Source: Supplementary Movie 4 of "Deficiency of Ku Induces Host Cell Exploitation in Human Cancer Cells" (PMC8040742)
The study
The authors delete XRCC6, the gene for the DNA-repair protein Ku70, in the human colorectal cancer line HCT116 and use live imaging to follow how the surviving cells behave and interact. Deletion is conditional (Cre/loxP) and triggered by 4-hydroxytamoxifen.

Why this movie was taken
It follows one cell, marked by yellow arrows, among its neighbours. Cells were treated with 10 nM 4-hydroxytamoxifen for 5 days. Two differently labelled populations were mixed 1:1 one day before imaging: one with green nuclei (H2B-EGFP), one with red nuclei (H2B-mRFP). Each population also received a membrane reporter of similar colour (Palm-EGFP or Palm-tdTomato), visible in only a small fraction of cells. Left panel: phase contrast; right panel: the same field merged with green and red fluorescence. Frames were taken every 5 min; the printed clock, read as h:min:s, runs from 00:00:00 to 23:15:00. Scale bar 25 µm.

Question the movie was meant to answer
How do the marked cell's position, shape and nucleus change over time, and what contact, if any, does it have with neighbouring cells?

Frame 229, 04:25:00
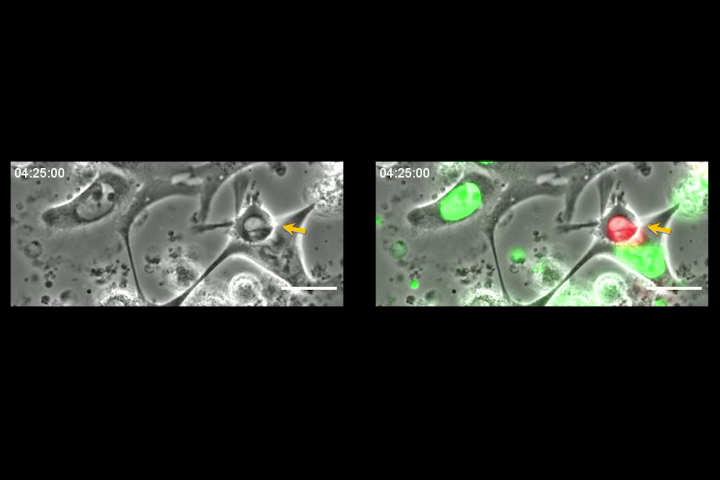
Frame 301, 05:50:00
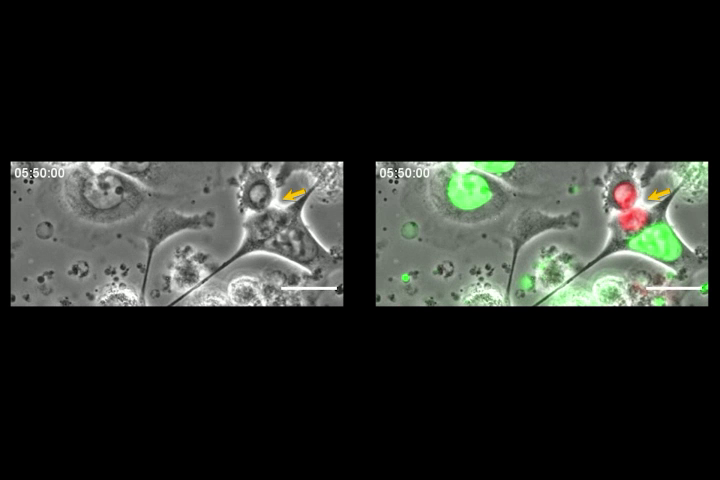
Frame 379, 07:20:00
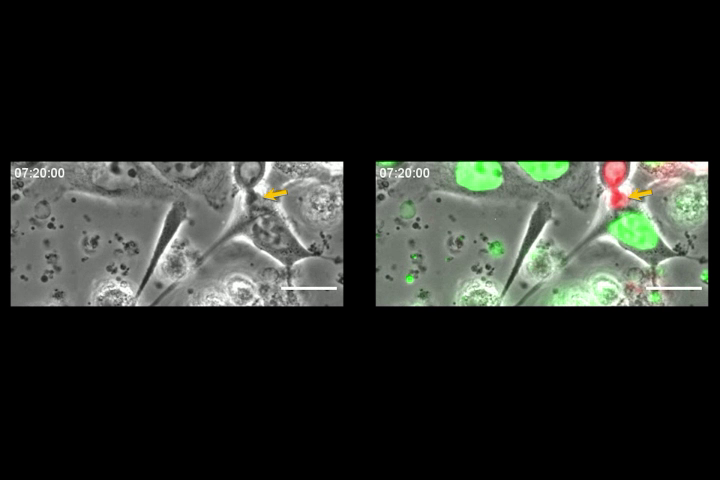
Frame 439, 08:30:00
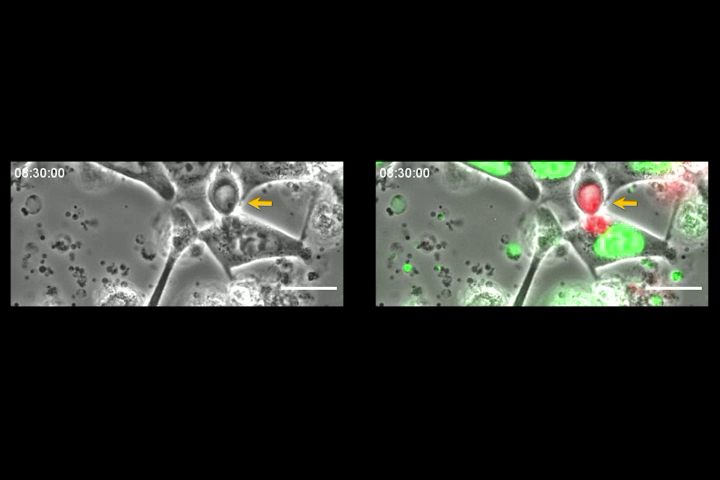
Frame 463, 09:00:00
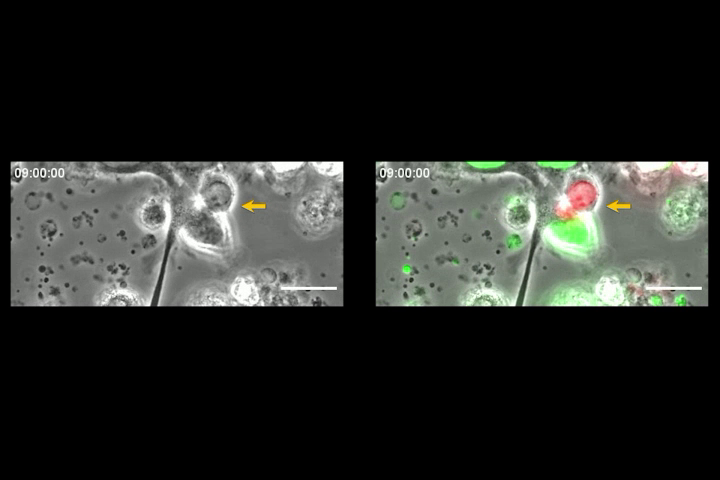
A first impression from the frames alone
Part of an interphase nucleus stays in the neighbour's outline while the cell body withdraws, then is recovered through a narrow neck. Seen: from about 04:25 the marked body moves away while a large H2B-mRFP lobe stays beside the partner's nucleus. The nucleus forms an hourglass (clear at 05:15 and 05:50). The lobe shrinks, stalls against the partner nucleus (07:55-08:35), and is gone by 10:35, leaving one main nucleus. Known: in entosis the inner cell sits whole in a vacuole beside a crescent-shaped host nucleus; that is not evident here. Inference: this could be partial, reversible nuclear entry into another cell, through a membrane pocket or a transient opening. The plainer alternative is a nucleus caught between overlapping cell bodies. The background describes nothing like it.

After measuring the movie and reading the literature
One nucleus pinched between two cells, then recovered
In one filmed cancer cell, the nucleus was pinched into an hourglass for nearly six hours, at first with more than half beside a neighbour's nucleus, and ended whole again; the authors called this a failed cell division, but no division is visible during the movie.

This report rests on one event in one cell. The tests that would settle it, depth sections, membrane and nuclear-envelope labels and raw intensities, cannot be run on this movie, and one test that could be run, the balance of signal between lobes, came out against simple transfer.

What is seen is clear. A red-labelled cell overlaps a green-labelled neighbour. In every retained time point up to about four hours its nucleus is a single textured oval, and no mitotic figure appears in 61 time points up to five hours. As the body starts to withdraw, a dark cleft and a crescent appear next to the neighbour's nucleus, then open into an hourglass. At 5.4 h the lobe on the neighbour's side is the larger, 697 against 404 pixels. By 7.3 h it is 271 against 556. It recovers to 435 at 8.5 h, then dwindles to 71 at 10.1 h and is gone at 10.3 h. The final nucleus is close in size and brightness to the rounded one at the start.

The paper shows the same cell in Supplementary Figure S3 and calls it failed division, with one daughter nucleus transferred into and merged with the other. The two joined masses and their merging are therefore already reported. Division during the movie is not supported.

The simplest account is a single nucleus, perhaps lobed, folded and pinched where two cells overlap. Against it, the body-side lobe gained only 14-60% of what the other lost, depending on the interval, and the neck vanishes from the mask at three time points. Focus, rounding and overlap may explain this, but are not proven to. A cell that already held two closely packed nuclei before the movie started remains possible at about one in four; total area does not rule it out.

The first reader's stronger idea, that part of the nucleus entered the neighbour, is untested. The lobe lies within the neighbour's outline in projection, no vacuole rim is seen, and histone labels do not mix. A foot trapped under or over the neighbour fits as well. The paper's confocal Figures 1C and 2A show engulfed nuclei or cells, but no pinched nucleus.

No clear second case was found in four other movies, though most could not show one well, and no control movie exists, so nothing links this to Ku70 loss. Nuclear squeezing through cellular barriers and live escape from entosis are known. What is left is a corrected reading of a published event: apparent failed division in flat widefield movies can be a pinched interphase nucleus.

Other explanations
(a) Failed division during the movie, daughters merging (authors): about 3%. For: two rounded joined lobes at 5-6 h. Against: no mitotic figure in 61 time points at roughly 5-min spacing; lobes change size; ends as one interphase-like nucleus.
(b) A binucleate or split-lobed cell formed before the movie, whose two parts were pressed together, separated and re-packed: about 25%. For: bright overlap band and cleft at 4.2-4.8 h; Ku-null cells in the paper are often multinucleate; two nuclei pressed side by side would also keep total area (1039 px single, 1101 px two lobes), so the area test does not exclude this; lobe signals do not balance. Against: smooth single outline for 4 h without a persistent dividing line; lobes of 763/182, 404/697 and 552/319 px are not two fixed bodies; single outline at the end.
(c) Stable fusion: under 3%; no histone exchange detected and the cells part.
(d) Complete classical entosis at the hourglass stage: under 5%; the upper body is outside and no bright vacuole rim is seen around the lobe.
(e) Part of the lobe left behind or destroyed: about 5%, overlapping with the above. For: poor signal balance. Against: no red remnant seen in the partner; final nucleus not smaller than the rounded starting one.
(f) Pure imaging artefact: about 1%; seen in phase and red over dozens of time points.

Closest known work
Nearest: PMC8040742 (opened): same cell and frames, read as failed division. Left as new: the frame-by-frame absence of mitosis and the lobe measurements, hence a different reading.
PMC3777879 (opened, passages): T cells squeeze a stiff nucleus through endothelial barriers using myosin IIA. Same: nucleus passing a tight gap made by other cells. Differs: cell type, completed crossing.
PMC5624876 (opened, passages): in attached MCF7 cells, 4 of 13 traced inner cells left the entotic vacuole. Same: reversible entry. Differs: whole cell in a vacuole; no half-trapped nucleus in passages read.
PMC4091095 (opened, passages): two-colour H2B assay of cell-in-cell invasion, half-moon host nucleus; no pinched invader nucleus in passages read.
PMC3933692 (opened, passages): cancer cells cross single endothelial cells through a pore ringed by myosin.
PMC8177636, PMC11338266, PMC8750110 (not opened, search summaries): nuclear deformation in constrictions.

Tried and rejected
The first segmentation had a wrong clock formula and included the yellow arrow; not used. The claim that lobes exchange material reciprocally was narrowed after the full table showed that gains cover only 14-60% of losses. The claim that total area excludes two stacked nuclei was dropped, because two nuclei side by side would fit it too. Early lobe shares (4.4-5.0 h) may reflect unfolding and how overlap is assigned. Near 6.9-7.8 h the body touches the top of the field or the arrow, so body values are minima. Up/down labels swap after 9.2 h and were corrected. One split at 3.77 h was due to the arrow. The other-movie scan also catches membrane-labelled and touching cells. Stable fusion was tested by label exchange and rejected.

